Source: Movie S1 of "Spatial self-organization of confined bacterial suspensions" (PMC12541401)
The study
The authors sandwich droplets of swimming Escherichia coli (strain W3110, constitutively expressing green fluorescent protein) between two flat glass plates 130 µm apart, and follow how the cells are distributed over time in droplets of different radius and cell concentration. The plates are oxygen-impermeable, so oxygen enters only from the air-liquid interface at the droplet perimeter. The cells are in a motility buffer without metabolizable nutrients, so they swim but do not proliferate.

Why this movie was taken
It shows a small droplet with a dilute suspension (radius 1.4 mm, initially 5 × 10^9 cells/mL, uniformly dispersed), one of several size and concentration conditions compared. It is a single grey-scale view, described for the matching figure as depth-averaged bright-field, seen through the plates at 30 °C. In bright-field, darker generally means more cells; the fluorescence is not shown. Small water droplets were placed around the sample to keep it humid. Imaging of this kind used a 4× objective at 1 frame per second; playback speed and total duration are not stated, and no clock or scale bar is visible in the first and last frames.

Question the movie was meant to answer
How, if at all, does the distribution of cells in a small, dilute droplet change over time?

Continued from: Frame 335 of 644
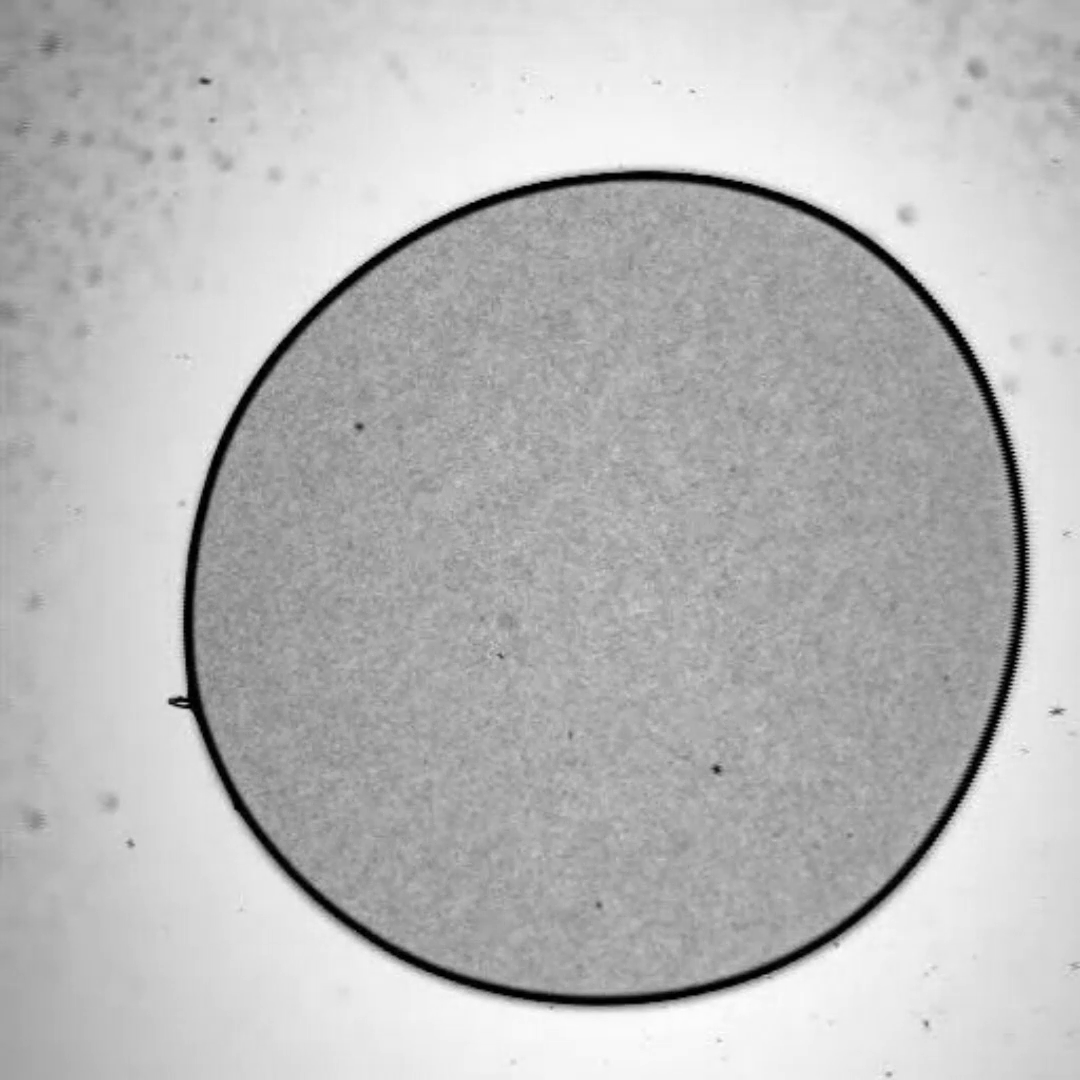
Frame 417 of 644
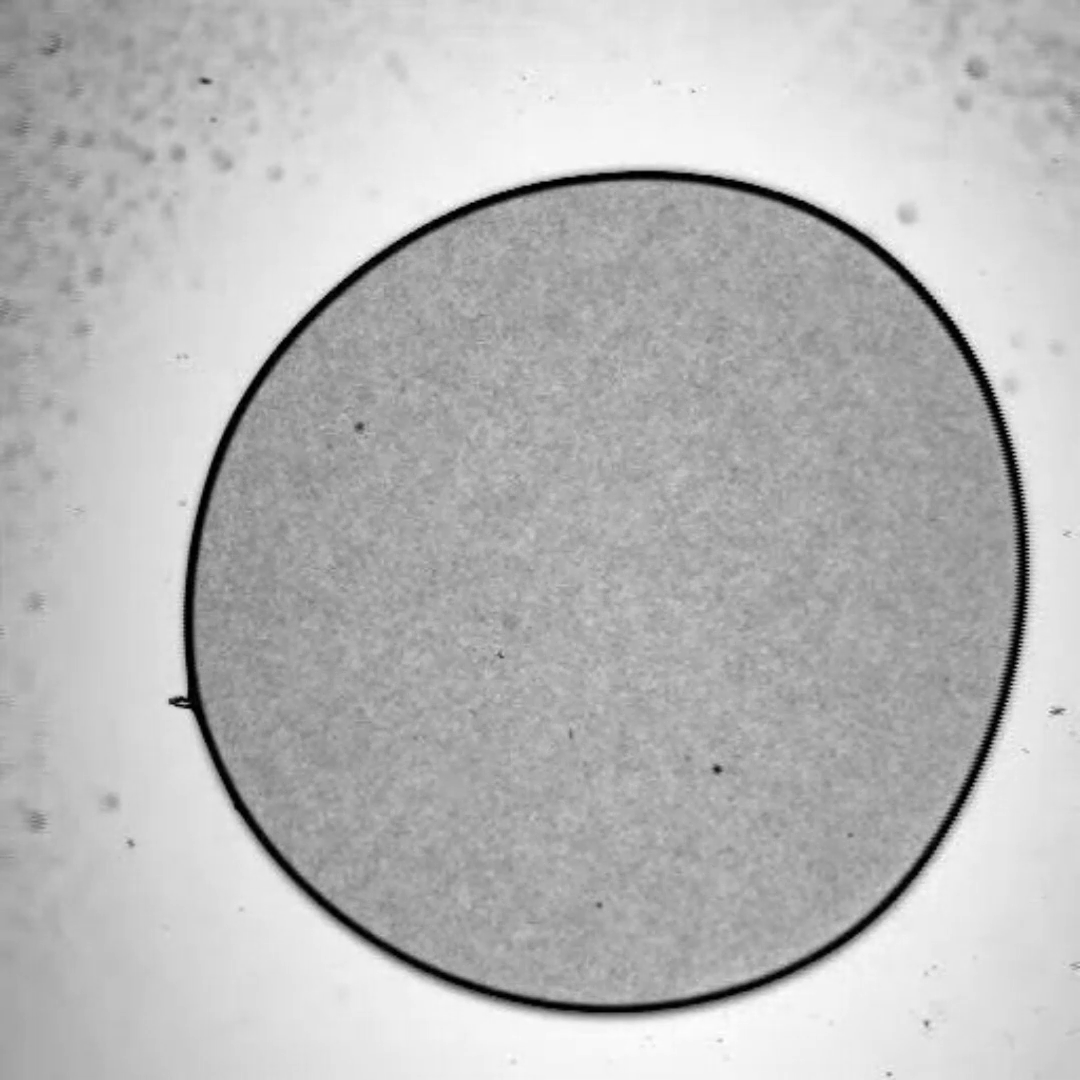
Most of the cells remain evenly mixed, but a thin paler strip now lies just inside the advancing lower edge, about 70 µm deep. It is the opposite of cells gathering at their oxygen source. The strip may be the shifting meniscus bending light, or new liquid that cells have not yet entered.

Elsewhere the longer wait tightens the limit on directed migration. At one second or more per movie frame, at least seven minutes have passed, so even a modest net drift of 1 µm/s toward oxygen would have carried cells roughly 400 µm, more than a quarter of the radius. That should have enriched the margin and thinned the interior, yet the grey stays level apart from the strip, uneven lighting and flicker. Net drift is therefore probably well below that value, as expected if edge supply still meets demand and leaves only a weak gradient. A population that has uniformly slowed is still not excluded.

The lower air-liquid edge advances by about 1% of the droplet's width, while the opposite edge and the side with the attached particle stay nearly fixed. This local wetting or water uptake adds about 1% to the area.

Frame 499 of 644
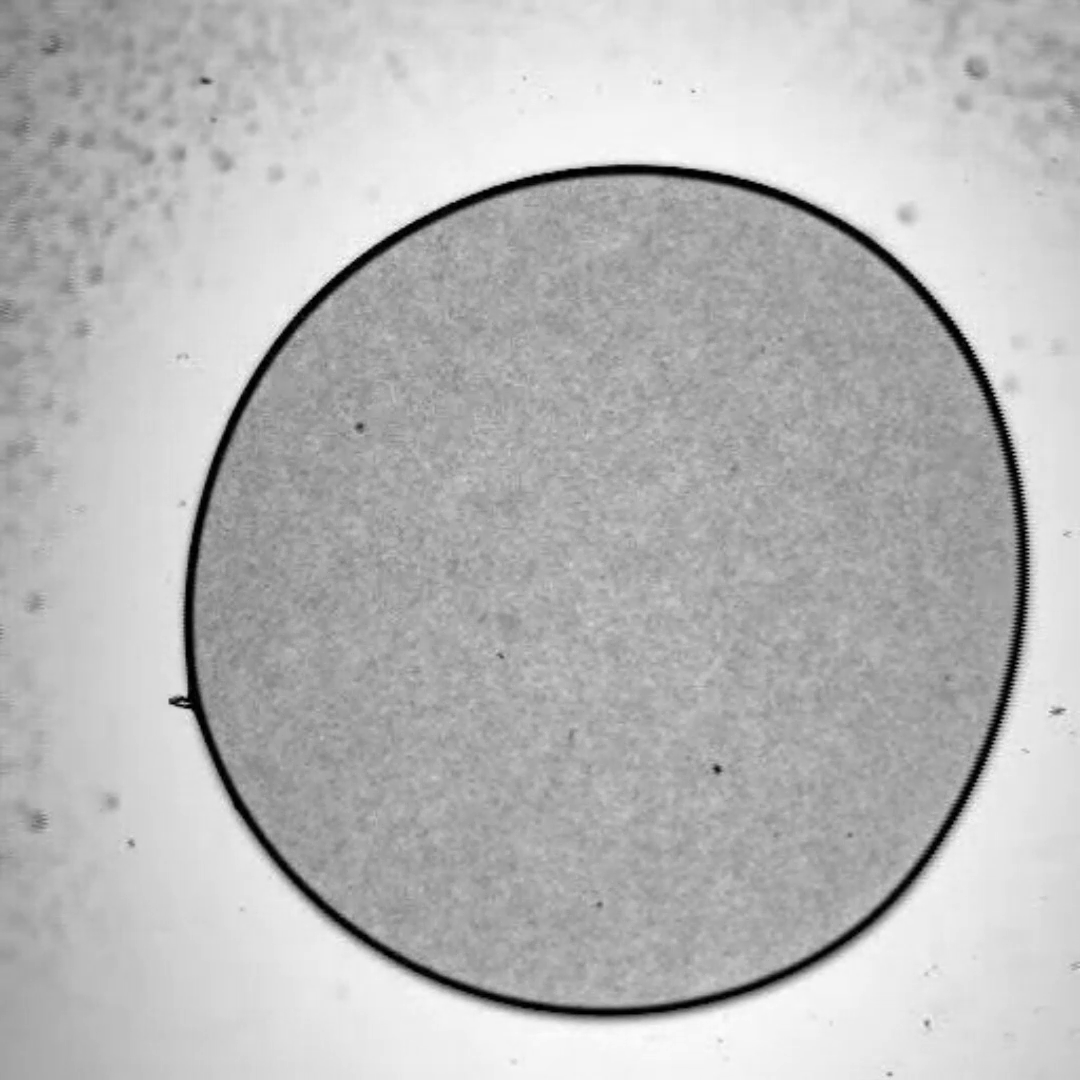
The bacteria show no thickened margin, cleared zone or dense core; only the pale strip inside the lower edge departs from an even spread. By a rough budget, the oxygen first dissolved in the buffer amounts to about 3 × 10^7 molecules per cell, so without renewal it would last these eight or more minutes only if each cell used less than about 6 × 10^4 per second. Any faster respiration must by now depend on inflow from the perimeter, and the even grey remains consistent with inflow meeting it.

A slowed population gains some ground, however. Much of the interior's mottled texture stays in place over a minute or more, whereas swimming cells would rearrange it within seconds. Many cells may be stuck, settled or slow, although compression can also hold texture still.

The upper air-liquid edge slips outward first, briefly leaving a flattened shoulder beside it; the shoulder then fills out until the outline is smooth again. This looks like a contact line catching and releasing on the glass. Because no other side retreats, the droplet gains about 1% in area, so slipping and swelling are probably acting together.

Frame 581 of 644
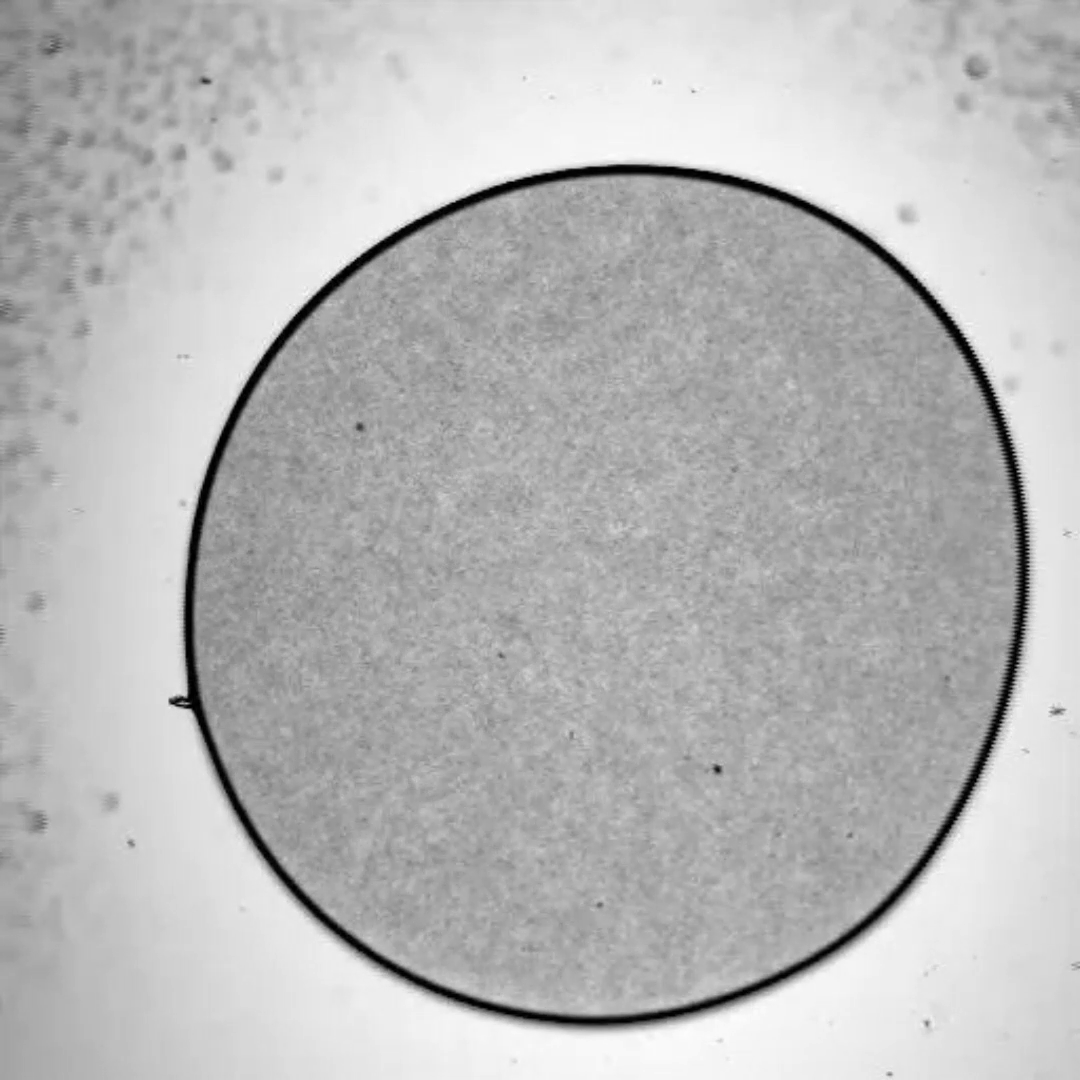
The cells keep their even distribution through the interior, with no dense band, clearing or core, but the pale strip inside the lower edge strengthens and lengthens as that edge advances. Where the edge has stopped moving the strip also stays. Swimming cells should refill a zone under 100 µm deep in about a minute, so a lasting strip means either that the meniscus bends light there or that the cells beside it barely move.

At one second or more per movie frame, nearly ten minutes or more have passed, a substantial part of the roughly twenty minutes in which swimming alone would mix cells across this disc. A strong bias toward oxygen in actively swimming cells should have left a mark by now, so a steady supply-and-demand balance remains a good reading, with general slowing as its rival.

In a simple diffusion model, the oxygen drop from perimeter to centre scales with cell density times radius squared. Doubling the radius would therefore cost four times as much as this droplet, while doubling the density would cost twice. Small size and dilution probably help keep the centre supplied.

The lower air-liquid edge creeps outward by about 1% of the droplet's width while the other edges stay nearly pinned.

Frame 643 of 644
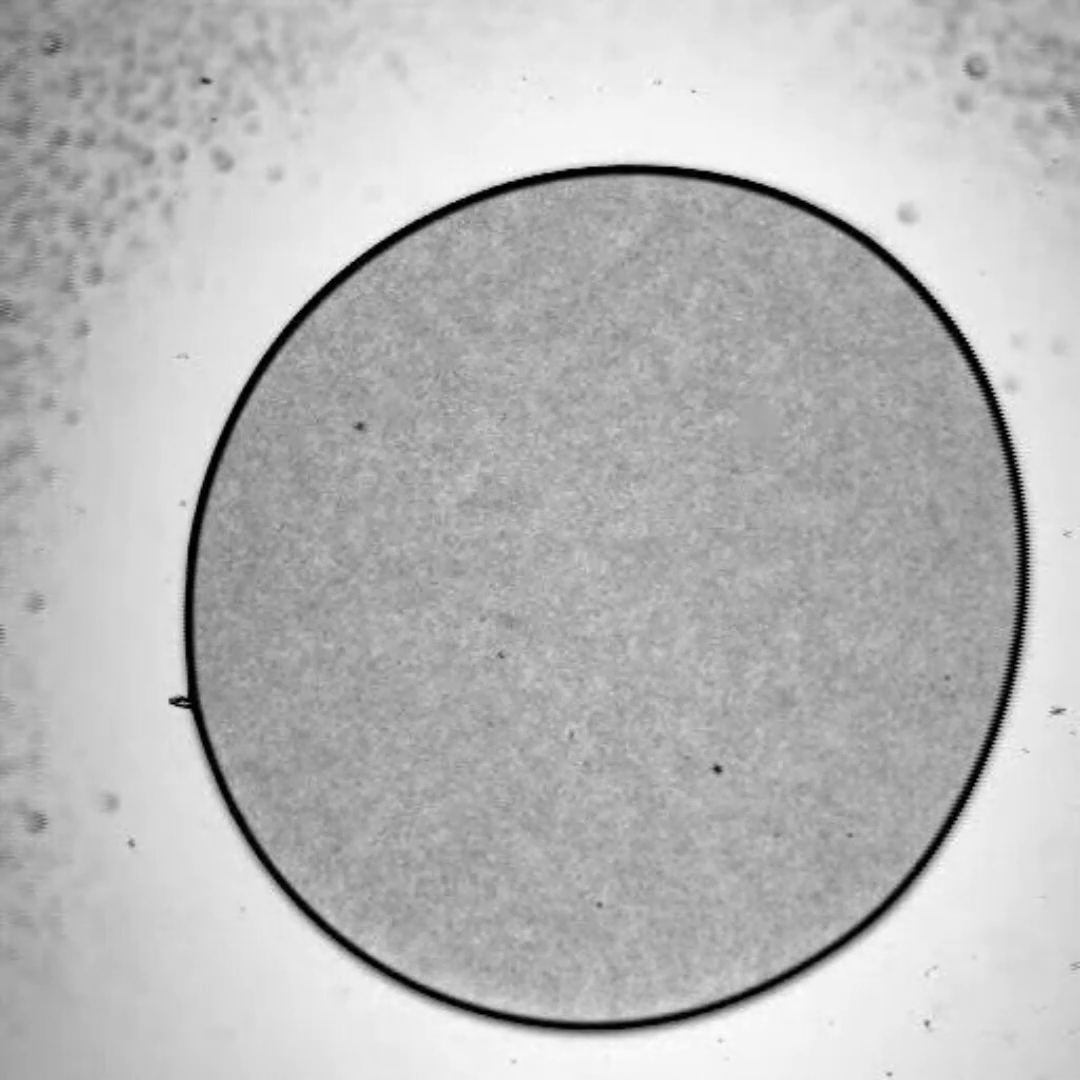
By the end of the movie the cells are still evenly dispersed through the interior, with no dense margin, cleared core or central cluster, so this small, dilute droplet broadly keeps its starting distribution for almost eleven minutes, or longer if frames are more than a second apart. A likely reason is that oxygen diffusing in from the perimeter still meets the cells' modest respiration at the centre, leaving too shallow a gradient to bias their runs or stop them locally. That remains an inference: the frames record neither oxygen nor swimming speed, a uniformly slowed population would look the same, and a redistribution slower than this recording is not excluded.

The lower air-liquid edge creeps outward again, by under 1% of the droplet's width, while the other sides stay pinned. The pale strip inside it strengthens further, reaching about 90 µm inward and losing up to about a third of the local darkening. This is the opposite of cells gathering at the oxygen source. The shifting meniscus may be bending light there; alternatively, sluggish cells have not followed the newly added liquid.

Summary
*E. coli* cells in this droplet share one oxygen supply, renewed only through the air-liquid perimeter. Swimming depends on proton motive force, probably maintained by respiring internal reserves. If consumption outran supply, actively swimming cells should climb the oxygen gradient or slow in the starved centre.

They show neither pattern. The suspension starts evenly mixed (frame 1) and its interior is still even at frames 89, 253, 499 and 643. The last is at least about 11 minutes in if images were taken once a second, and perhaps much later: a clock on the study's concentrated droplet advances nearly 8 units, probably seconds, per movie frame. The one departure is a pale strip inside the lower edge, which appears by frame 417 and strengthens to the end. Oxygen probably reaches the centre and leaves too shallow a gradient to bias runs, though neither oxygen nor swimming speed is visible.

The droplet itself grows. Its area is constant until about frame 100, then rises by about 8%, edge by edge, as the contact line catches and slips. The interior pales by about as much as an 8% dilution would cause. Absorbed water is the probable cause, though plates drawing slightly together would look alike.

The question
In this small, dilute droplet the cells do not visibly redistribute: no dense margin, cleared interior zone or central core forms. The movie answers this clearly at whole-droplet scale for its own duration; frames 1, 253, 499 and 643 show it best. The same kind of view of the study's concentrated small droplet shows a dark core and pale annulus plainly, so patterns that strong would have been seen. The study's simulation of a small dilute droplet also stays nearly uniform for 30 minutes. The answer is only partial beyond that. Modest density changes could be lost in uneven lighting and compression, the dark meniscus hides the outermost cells, and slower redistribution is not excluded. The movie does not show why the cells stay dispersed, because a uniformly slowed population would look alike. In other work, *E. coli* in buffer with lactate stopped swimming about 2 mm from air at roughly a fifth of this density (PMC4726332), so an adequate supply here should not be taken for granted.

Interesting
1. Condensation appears from about frame 200 and thickens to the left and above, but keeps about 0.4–0.5 mm clear of the droplet. The salty buffer is probably drawing in water vapour, mildly lowering osmolarity for the cells. I am fairly confident of the clear zone, moderately of the cause. Test: match the humidity source's osmolarity to the buffer and measure droplet area and swimming speed.

2. The pale strip forms along edges that advanced after about frame 335, and stays for over 200 frames where the edge has stopped. The side that advanced earlier has almost none. Swimming cells should refill it in about a minute, so either the meniscus bends light or cells there barely move. Confidence in real cell depletion is low. Test: image GFP there, with non-motile cells and passive beads as controls.

3. The interior mottle becomes coarser by frame 253 and much of it then stays in place over 64 frames and more. In the concentrated droplet, regions of well-mixed or annular cells lose their texture within about 8 frames, while the dense core keeps it. Many cells here may be stuck, settled or slowed, which would weaken the oxygen-supply reading; compression could also hold texture still. Confidence is low to moderate. Test: track cells at several depths in uncompressed images, comparing motile and non-motile strains.

